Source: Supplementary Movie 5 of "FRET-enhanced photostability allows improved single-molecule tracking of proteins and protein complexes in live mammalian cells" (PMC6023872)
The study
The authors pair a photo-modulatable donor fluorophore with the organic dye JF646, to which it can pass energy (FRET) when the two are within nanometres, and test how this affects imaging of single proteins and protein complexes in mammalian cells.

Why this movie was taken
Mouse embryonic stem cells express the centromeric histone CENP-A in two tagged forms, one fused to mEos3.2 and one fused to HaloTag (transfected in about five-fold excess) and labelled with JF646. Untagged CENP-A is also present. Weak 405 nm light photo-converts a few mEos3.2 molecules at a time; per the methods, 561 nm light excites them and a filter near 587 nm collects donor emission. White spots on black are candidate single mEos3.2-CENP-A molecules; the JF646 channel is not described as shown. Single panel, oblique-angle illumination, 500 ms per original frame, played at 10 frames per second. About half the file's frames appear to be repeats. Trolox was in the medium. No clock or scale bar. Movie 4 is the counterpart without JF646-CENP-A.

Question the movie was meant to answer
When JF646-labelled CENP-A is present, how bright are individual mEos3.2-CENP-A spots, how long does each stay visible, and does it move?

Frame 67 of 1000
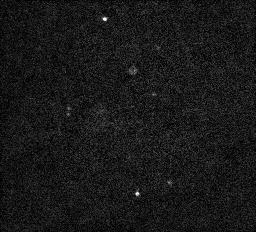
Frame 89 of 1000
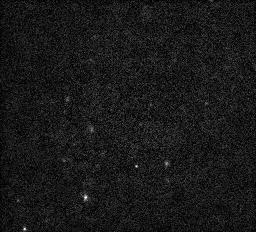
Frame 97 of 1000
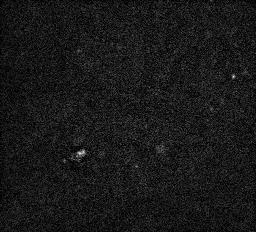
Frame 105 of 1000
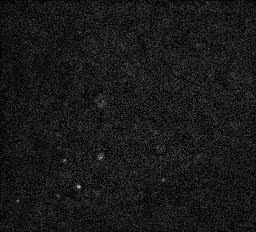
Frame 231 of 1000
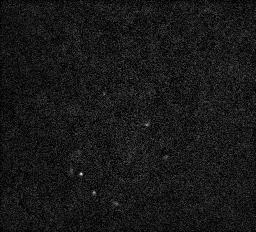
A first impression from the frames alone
One chromatin site relights through nearly the whole movie, and two close positions seem to take over from each other. Frames: in the contact sheets a spot or blur lies at nearly the same place in roughly a third of the sampled frames (including 58, 105, 115, 172, 229, 257, 371, 400, 514, 653, 742, 827, 884, 913, 955, 970, 999). By eye these fall into two positions about one spot width apart. The upper one is used at about 58, 86, 115, 172, 257 and 400. The lower one is used at 105, 229, 371 and then at nearly every sighting from 514 to the end. Frame 742 shows two touching lobes and frame 827 a bright spot with a shoulder. The notes follow this kind of recurrence only for tens of seconds. Knowledge: a photo-converted mEos3.2 rarely supplies minutes of emission, and a centromere holds many CENP-A copies. Inference: this is probably a CENP-A-rich centromere or a chromocentre with two centromeres. The late dominance of one position could come from local depletion of unconverted donors, a small displacement of the whole site, or chance. A blinking contaminant is the main alternative.

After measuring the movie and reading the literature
One cell spot keeps relighting from several positions
A small patch of one cell relights dozens of times from at least three resolvable positions, one of which goes quiet midway, which is ordinary for a cluster of tagged molecules that switch on, blink and burn out at random, although neither the patch's identity nor the number of molecules could be tested.

What could not be tested comes first. No JF646 or centromere channel is supplied for this field, so I cannot say that the patch is a centromere. No movie without 405 nm light exists, and the lack of a 6 s rhythm in onsets has no positive control.

The observation itself, one site in one movie, is real. In 500 distinct frames the patch holds two positions 4.6 pixels apart; a single cluster is clearly rejected. The upper is dim, glows for seconds at a time, and is silent after about frame 430 apart from one flash nearby. The lower flashes from frame 101 to the end. The patch has 34 visits, where random placement gave at most 7.

Three details need correcting. The positions are nearer two spot widths apart than one. The takeover is partial, as the lower position fires while the upper is in use. The lower position splits into two, and these explain the lobes at frame 741 and the shoulder at 827.

Movement is unlikely: 12 other sites show no common shift, the field shows no focus trend, and the supplement lists the cells as fixed. Against this, the lower spot itself sharpens with time.

Relighting is not unique. With the same detector, 11 sites here and 5 in Movie 4, without JF646, have 17 or more visits. This patch is extreme, with 39 visits, and none in Movie 4 reaches 30. The hand-over is weak: once each site's bunching is kept, p is 0.007 for 1 of 20 neighbouring pairs, chosen after looking. Two other pairs here are stronger; none of 8 tested in Movie 4 reaches 0.01.

The number of molecules is open. One sub-position gave 13 visits with scatter matching the paper's 20 nm precision if a pixel is 160 nm, as one blinking molecule would. But only 2 of 351 mEos3.2 sites on glass reached 13. A contaminant is not excluded.

The most novel reading, an acceptor-paired molecule at the upper position, lost support: at equal threshold its brightness ratio is 0.80, not the paper's 0.61.

The paper already draws such clusters, one two-lobed, without time order. Detection of CENP-A molecules at different times and repeated mEos3.2 blinking are published. Only the time order at one site is left, and it does not stand out. The best reading is ordinary random sampling of a molecular cluster.

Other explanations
1. Repeated blinking of only a few emitters: about 20%, and possible for B alone. For: B's SD of 0.12 px is about 20 nm at 160 nm/px, equal to the paper's precision of 20 +/- 4 nm for this condition; a Movie 4 site has 18 visits with SD 0.15/0.13 px. Against: only 2 of 351 sites on glass reach 13 visits (my first, looser count of 2 of 33 in a check is withdrawn), and the paper's mean is 1.7 switching events per molecule. 
2. Contaminant or autofluorescent granule: about 15%. For: recurring sites lie scattered across the field; no marker or no-405 movie. Against: three or more positions with discrete flashes and dark gaps. 
3. Site displacement, drift or refocus: about 5%. Against: U and L overlap in time, no common shift, no field focus trend, cells listed as fixed. For: L's own sigma falls, individual site shifts scatter 0.4-0.7 px. 
4. The 'takeover' as one selected pair: best account of the timing. 6 of 20 near pairs (30%) but also 172 of 970 far pairs (18%) have p<0.01; after shifts 3 near pairs remain, one stronger than U-L (p 0.002 on 17.7,204/200) and one equal to it (62.7,166.6; p 0.002) against U-L's 0.007. 
5. Local donor depletion at U: compatible, not separable from bleaching of one or a few molecules.

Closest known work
Nearest: PMC6023872 itself (opened), same system, centromere clusters summed over time; what is left is only the time order at one site. 
PMC3411111 (opened in part): molecules of a fission-yeast CENP-A cluster are detected at substantially different times in PALM, with blinking corrected. Same principle; differs in species, mEos2 and no JF646. 
PMC7536177 (opened): fixed single mEos3.2 detected 6.48 times with 3.05 gaps on average; one blinking molecule gives a cloud as wide as the positional error, as B does. Differs: lipid bilayer, millisecond frames. 
PMC6769019 (opened in part): 250-300 nm interphase CENP-A clusters with sub-clusters. The A-B gap (about 0.3 um if 160 nm/px) is about one cluster wide; U-L is larger. 
PMC12637575 / PMC13557081: abstracts only, interphase CENP-A shells.

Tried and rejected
Withdrawn from my first version: that time-ordered neighbours are equally common in Movie 4 (that used unequal thresholds), the 0.62 brightness match, and '2 of 33' on glass. Rejected or weakened: site displacement and focus drift; frame-wise exclusion of U and L, rank correlation -0.10 (p 0.023) by frame but -0.26 (p 0.27) in 25-frame bins; dim persistence as a JF646-only signature. No answer: 405 nm folding. A check gave no output and was rerun as a check. Limits: 8-bit clipping, compression, unverified pixel size, one field per condition, no centromere channel, only the strongest 8 near pairs per movie shift-tested.

